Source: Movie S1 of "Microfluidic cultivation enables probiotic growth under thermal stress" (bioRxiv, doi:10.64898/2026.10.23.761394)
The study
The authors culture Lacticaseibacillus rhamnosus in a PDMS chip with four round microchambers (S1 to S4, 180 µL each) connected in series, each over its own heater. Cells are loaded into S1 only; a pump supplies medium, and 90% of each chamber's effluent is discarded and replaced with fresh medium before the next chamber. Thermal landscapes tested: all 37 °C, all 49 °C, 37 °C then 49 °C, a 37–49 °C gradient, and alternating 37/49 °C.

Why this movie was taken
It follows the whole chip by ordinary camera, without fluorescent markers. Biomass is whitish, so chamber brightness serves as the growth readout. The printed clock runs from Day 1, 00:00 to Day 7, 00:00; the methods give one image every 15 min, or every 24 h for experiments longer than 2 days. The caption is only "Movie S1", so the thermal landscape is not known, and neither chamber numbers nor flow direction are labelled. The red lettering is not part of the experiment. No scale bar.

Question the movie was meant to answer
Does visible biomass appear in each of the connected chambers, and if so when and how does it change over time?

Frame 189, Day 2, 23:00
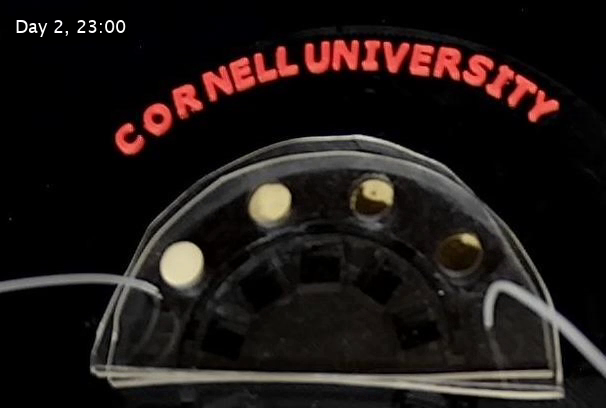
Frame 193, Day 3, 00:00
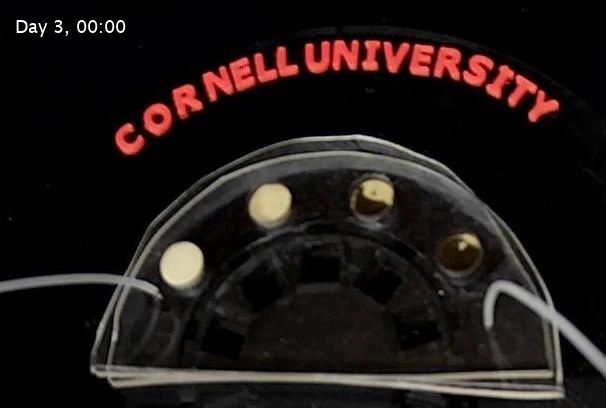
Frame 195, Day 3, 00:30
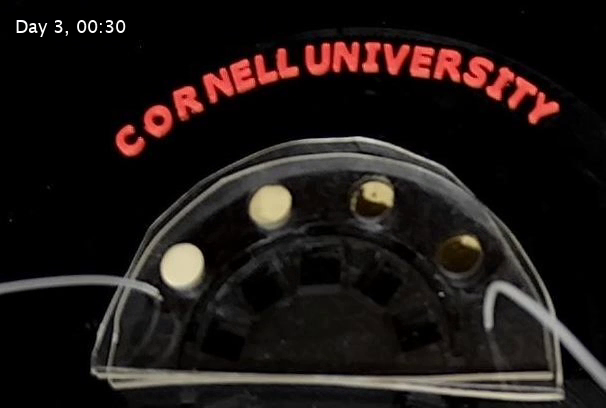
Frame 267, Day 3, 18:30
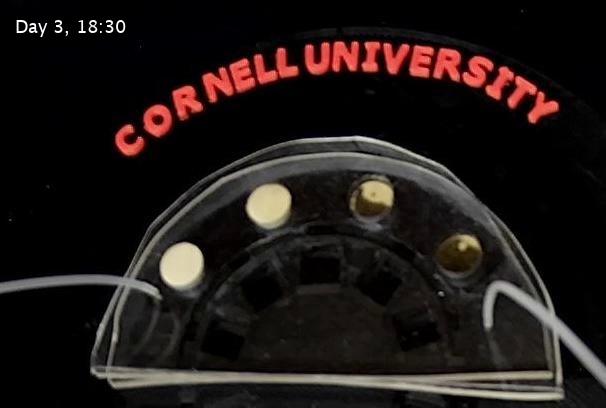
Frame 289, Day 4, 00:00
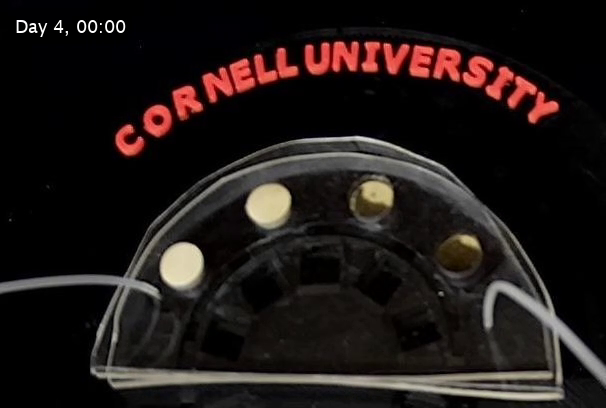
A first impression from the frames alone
Each downstream chamber fills when its upstream neighbour completes its own change. Seen: the first chamber pales through Day 2, and the second fills between about 18:00 and 23:00 that day. The second's paling boundary is still present at Day 5, 10:45 and gone by 15:00, and the third jumps to near-full cover at about 13:00 in between. The third's notch closes by Day 6, 10:15, and the fourth brightens between 10:00 and 11:00. Inference: three transitions may follow one rule, in which a chamber exports a large load of cells once it has no room left to retain them. Simple exponential growth from staggered seeding would not predict filling tied to upstream saturation. With three events in one chip, coincidence or a common flow change remains possible.

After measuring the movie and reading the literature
Chambers brighten in steps, without an overflow rule
In one chip of four linked bacterial chambers, sudden brightening steps are real and the last two chambers stepped together both times, but filling did not wait for the upstream chamber to finish, and what caused the steps is untested.

First, what is missing. There is one chip and one movie, with no pump or pressure record and no effluent counts, so no cause can be tested. A blind step test also went against my own first reading that every event was chip-wide: all four chambers changed within about an hour in 1 of 3 events, and on Day 2 only C2 made a detectable step.

The brightening itself is real. After registration, C2 fills on Day 2 evening, C3 changes abruptly at Day 5 13:00, and C3 and C4 step again on Day 6 morning, while lettering and bare chip stay flat at the onsets. C3 and C4 step together within an hour in 2 of 2 cases, more than circular shifts give, though two cases are few.

The proposed rule, that a chamber fills when its upstream neighbour completes its change, holds in order for 1 of 3 events. On Day 2, C2 starts at about 19:00-19:30, whereas C1's paling ends at 20:45 (20:00-21:45) and C1 had been fully covered for about 18 hours. On Day 5 the order is downstream: C1's outline and C2's boundary change by 12:45, C3 by 13:00, C4 from 13:00. On Day 6, C4 begins at 08:45, before C3 at 09:30 and before C3's notch closes by 10:15, although their largest steps are only 15 minutes apart. On Day 1 all four chambers start between 12:30 and 14:45 with none full. 'Complete' also means something different for each pair.

What could cause the steps is inference. C3's one-frame change is too fast for cells doubling in about 3.5 h, so biomass probably moved. A flow or pressure disturbance is plausible because one inlet feeds every branch. But simulated residence times are tens of minutes, so cells simply carried downstream could explain short lags, and the bubble trap weakens a bubble. Event 1 coincides with a small image shift and may be local growth in C2.

The paper partly anticipates this: Supplementary Note 4 names direct transport driven by upstream biomass pressure, without timing. All six main figures were viewed; none shows these events. Fig. S10, possibly this run, could not be opened. Known work describes abrupt detachment (PMC13669389) and early, gradual export (PMC3856045). What remains is a small caution for this one chip: brightness steps are not evidence of overflow from a full neighbour, and need flow records to interpret.

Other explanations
1) OVERFLOW RULE as proposed (about 10%). For: event 2 runs in downstream order; C1's paling end overlaps event 1 in time; the fastest C4 rise on D6 coincides with C3's notch closing. Against: clear upstream-first order in only 1 of 3 events; 'complete' is defined differently for each pair; C1 was fully covered about 18 h before C2 filled; C4 starts before C3's closure on D5 and D6; Day 1 onset in all four chambers with none full. Effluent counts could still rescue a weaker form.
2) ORDINARY CARRY-OVER of cells with flow, no disturbance (about 25% overall; about 45% for event 1's small C3/C4 rise). For: residence times of tens of minutes. Against: C3's one-frame re-patterning; C4 onset before C3 onset on D6.
3) LOCAL GROWTH or local rearrangement in one chamber (about 40% for C2 in event 1, which fills over about 3.5 h and is a C2-only step; unlikely for C3 on D5). 
4) HANDLING OR CAMERA artefact (<5% events 2 and 3; about 10% as trigger of event 1, given the shift at frame 176). Light spill from C2 is disfavoured by the flat background ROI between C2 and C3.

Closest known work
Nearest: the source preprint 10.64898/2026.10.23.761394, Note 4 phase iv (opened). Same strain and chip; states that upstream biomass pressure drives direct transport. Left as new: dated steps in one chip, C3-C4 pairing in 2 of 2, and the failure of a fullness trigger.
PMC13669389 (opened at keyword passages): agent-based P. aeruginosa biofilm model with cycles of growth and large stochastic detachment events. Same: abrupt biomass loss under flow. Differs: detachment from a surface in one domain, not redistribution between chambers.
PMC3856045 (opened at keyword passages): Pseudomonas biofilms in microfluidic channels; effluent cells rise from about 6 h and plateau at 3-4 days; sloughed aggregates rare. Differs: single channel; export begins early, which does not favour a saturation trigger.
PMC4511412, PMC11985495, PMC10803453: title and opening only; detachment model, serial microchambers for metabolites, review of adaptation chips.
No paper on paired steps in serially linked biomass-filled chambers was found in the searches run.

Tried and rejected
Chip-wide synchrony in every event: my own first reading; the blind step detector and circular-shift test gave all four chambers in 1 of 3, C1-C2 0 of 2 and C2-C3 0 of 1, so it is dropped. Repeated frames: no exact duplicates. Camera drift: change scores, dark-side ROIs and detector run on registered frames; events persist. Lighting: references flat at event onsets; D6 13:00 dimming and the D6 23:00 shift are global and excluded. Daily tube handling: not at the events. Lagged derivative correlation: C3-C4 r = 0.78 at 30 min, but C2-C3 0.24 and C1-C2 0.56 at 225 min, dominated by slow trends; not used as proof. Breakpoints near D5 05:00: wide and following a common step at D5 00:00; not interpreted. Matching to Figs 5-6 to recover the landscape failed.

